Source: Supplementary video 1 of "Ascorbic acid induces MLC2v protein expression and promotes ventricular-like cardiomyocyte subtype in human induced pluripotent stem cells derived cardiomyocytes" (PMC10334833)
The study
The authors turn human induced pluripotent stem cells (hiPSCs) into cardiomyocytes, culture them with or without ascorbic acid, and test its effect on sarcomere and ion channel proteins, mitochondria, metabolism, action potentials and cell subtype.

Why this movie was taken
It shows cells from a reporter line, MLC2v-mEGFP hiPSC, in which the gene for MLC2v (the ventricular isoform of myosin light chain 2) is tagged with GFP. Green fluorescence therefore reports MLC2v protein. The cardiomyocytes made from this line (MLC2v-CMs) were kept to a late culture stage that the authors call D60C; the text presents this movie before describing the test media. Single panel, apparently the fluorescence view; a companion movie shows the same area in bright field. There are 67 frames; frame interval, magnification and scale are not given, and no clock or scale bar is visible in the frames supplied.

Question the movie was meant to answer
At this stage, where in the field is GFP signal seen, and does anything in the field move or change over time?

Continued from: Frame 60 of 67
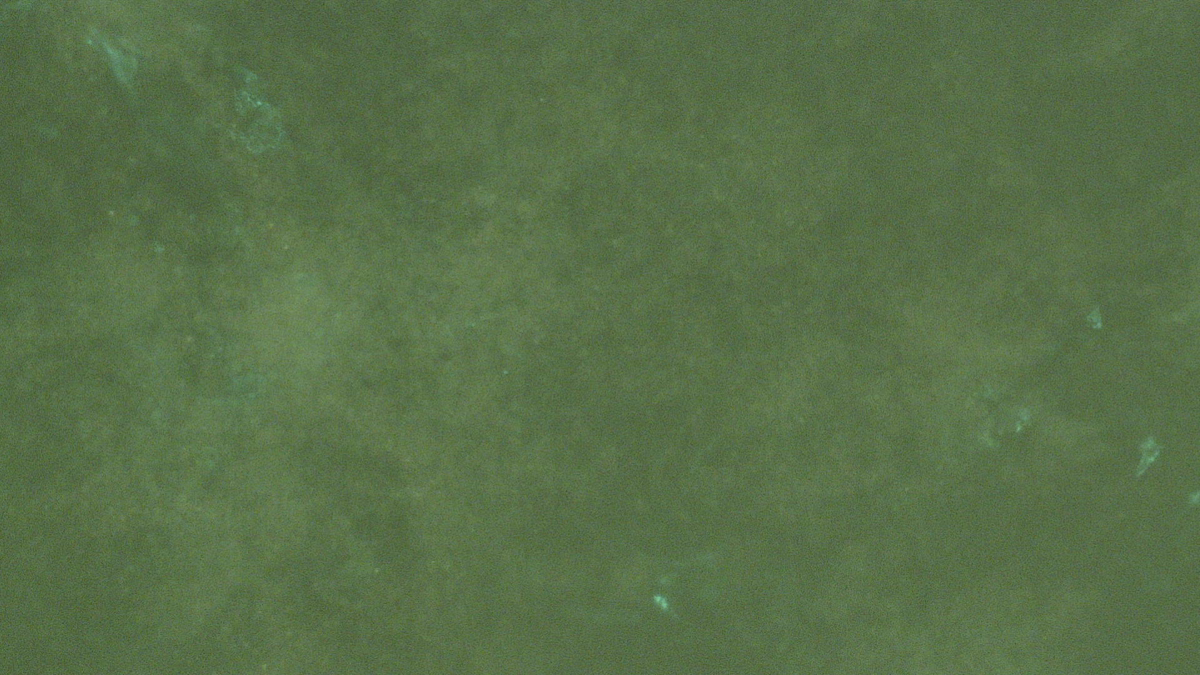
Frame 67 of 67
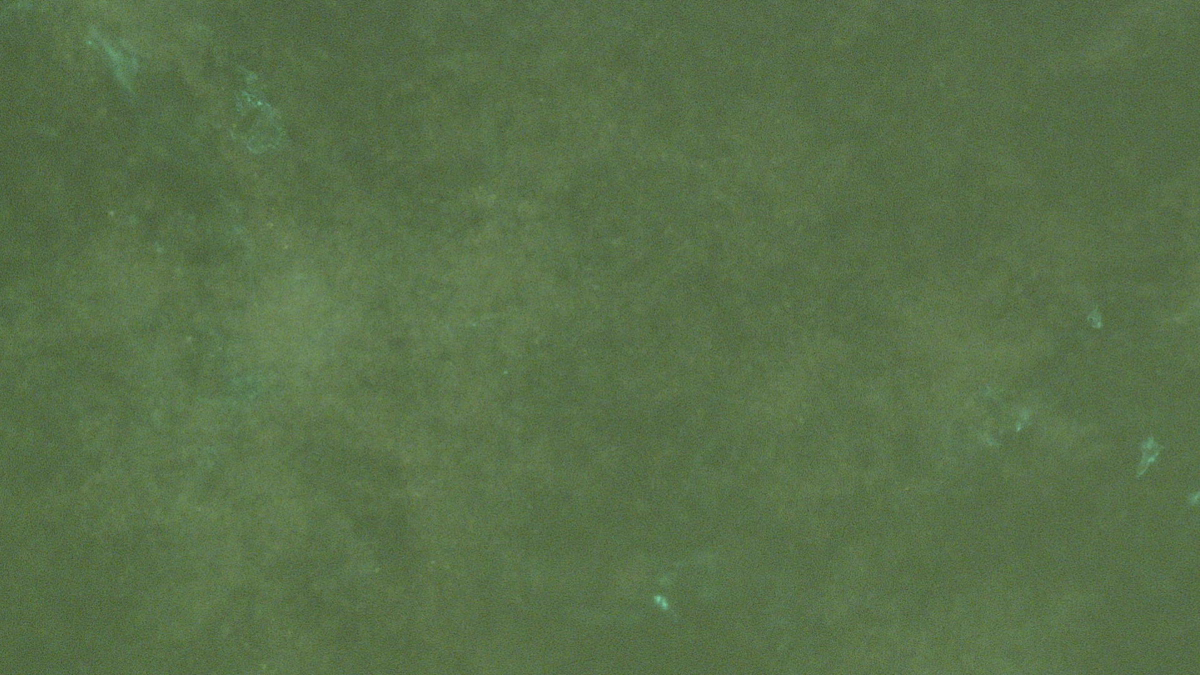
The culture completes its fifth relaxation, with the elongated group last to settle at about frames 61 to 62, and then rests to the end. The labelled sites finish in their original relaxed positions, and the tiny specks in the tissue between them stay put. No lasting deformation or migration has built up over the beats.

Across the movie the sheet contracts five times, near frames 6, 22, 37, 45 and 58. The gaps between beats are uneven, about 16, 15, 8 to 9 and 13 frames, so firing is repeated but irregular; the rate is unknown without a frame interval. Each site repeats nearly the same movement, and widely separated sites move within a frame or so of one another, as expected of a coupled sheet. Clear MLC2v is restricted to the same scattered sites, probably cells that hold more ventricular myosin or lie nearer focus. Dim tissue moves too, so contraction is not confined to the cells with clear reporter signal, although some of it may be passive.

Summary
Cardiomyocytes shorten when an action potential raises cytosolic calcium, freeing thin filaments so that myosin heads can pull. MLC2v stabilises the myosin neck and tunes force through its phosphorylation. Here the mEGFP tag reports MLC2v protein, not calcium, so a contraction is seen only as movement of labelled structures.

The culture beats five times, near frames 6, 22, 37, 45 and 58, and rests between. In each beat the elongated group and lacy patch are pulled together toward the near edge of the culture, while the uppermost distant spot and the angular spot approach each other, shortening the gap between them by about 2%. Every site then returns to its resting place. The movements are small, about two pixels at most in this 1200-pixel-wide copy, but they stand well above the resting scatter, recur in the same directions and differ between sites, which a moving stage would not produce.

Clear MLC2v signal stays in the same elongated group, lacy patch and few distant sites from frame 1 to 67, without new sites, loss or migration. A step up in brightness at frames 59 and 60 is equal across the whole field, so it is illumination or exposure and not new protein.

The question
The movie answers both parts. GFP signal sits in a few scattered sites, with weaker ones between them; dim regions cannot be called MLC2v-negative, because focus and background are uncertain. The haze is strongest where the bright-field movie shows the darkest, probably thickest, tissue.

The field also moves: labelled sites and much of the dim tissue contract and relax five times. The companion bright-field movie of the same area, 47 frames long, likewise shows five contractions involving most of the field. Rate and conduction speed cannot be given without a frame interval and scale, and displacement cannot tell which cells pull and which are dragged.

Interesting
First, the beats have a repeatable order. Weakly labelled tissue well below the lacy patch moves one to two frames before the bright groups, then is pulled back; the distant spots lead the elongated group by about half a frame. This could be conduction from an early site, or differences in contraction speed and stiffness. I am confident of the early movement, less so of the half-frame lag, and not of the cause. Fast voltage or calcium imaging of the same field, then local pacing, would separate these.

Second, the rhythm is irregular, with gaps of about 16, 15, 8 to 9 and 13 frames. Variable pacemaking or a competing early site could explain it. Five beats are too few to describe a rhythm; longer recordings with known timing, with and without pacing, would test it.

Third, beating tissue extends well beyond the bright MLC2v sites. In human stem-cell-derived cardiomyocytes grown for 35 days, only about 10 to 27% of cells expressed MLC2v exclusively on the better substrates (PMC12680726), so mixed isoforms are plausible here. Passive dragging, non-cardiomyocytes, depth or reporter silencing could also contribute. Co-staining for MLC2v, MLC2a and troponin T through the culture depth, with an unlabelled control for autofluorescence, would test it.

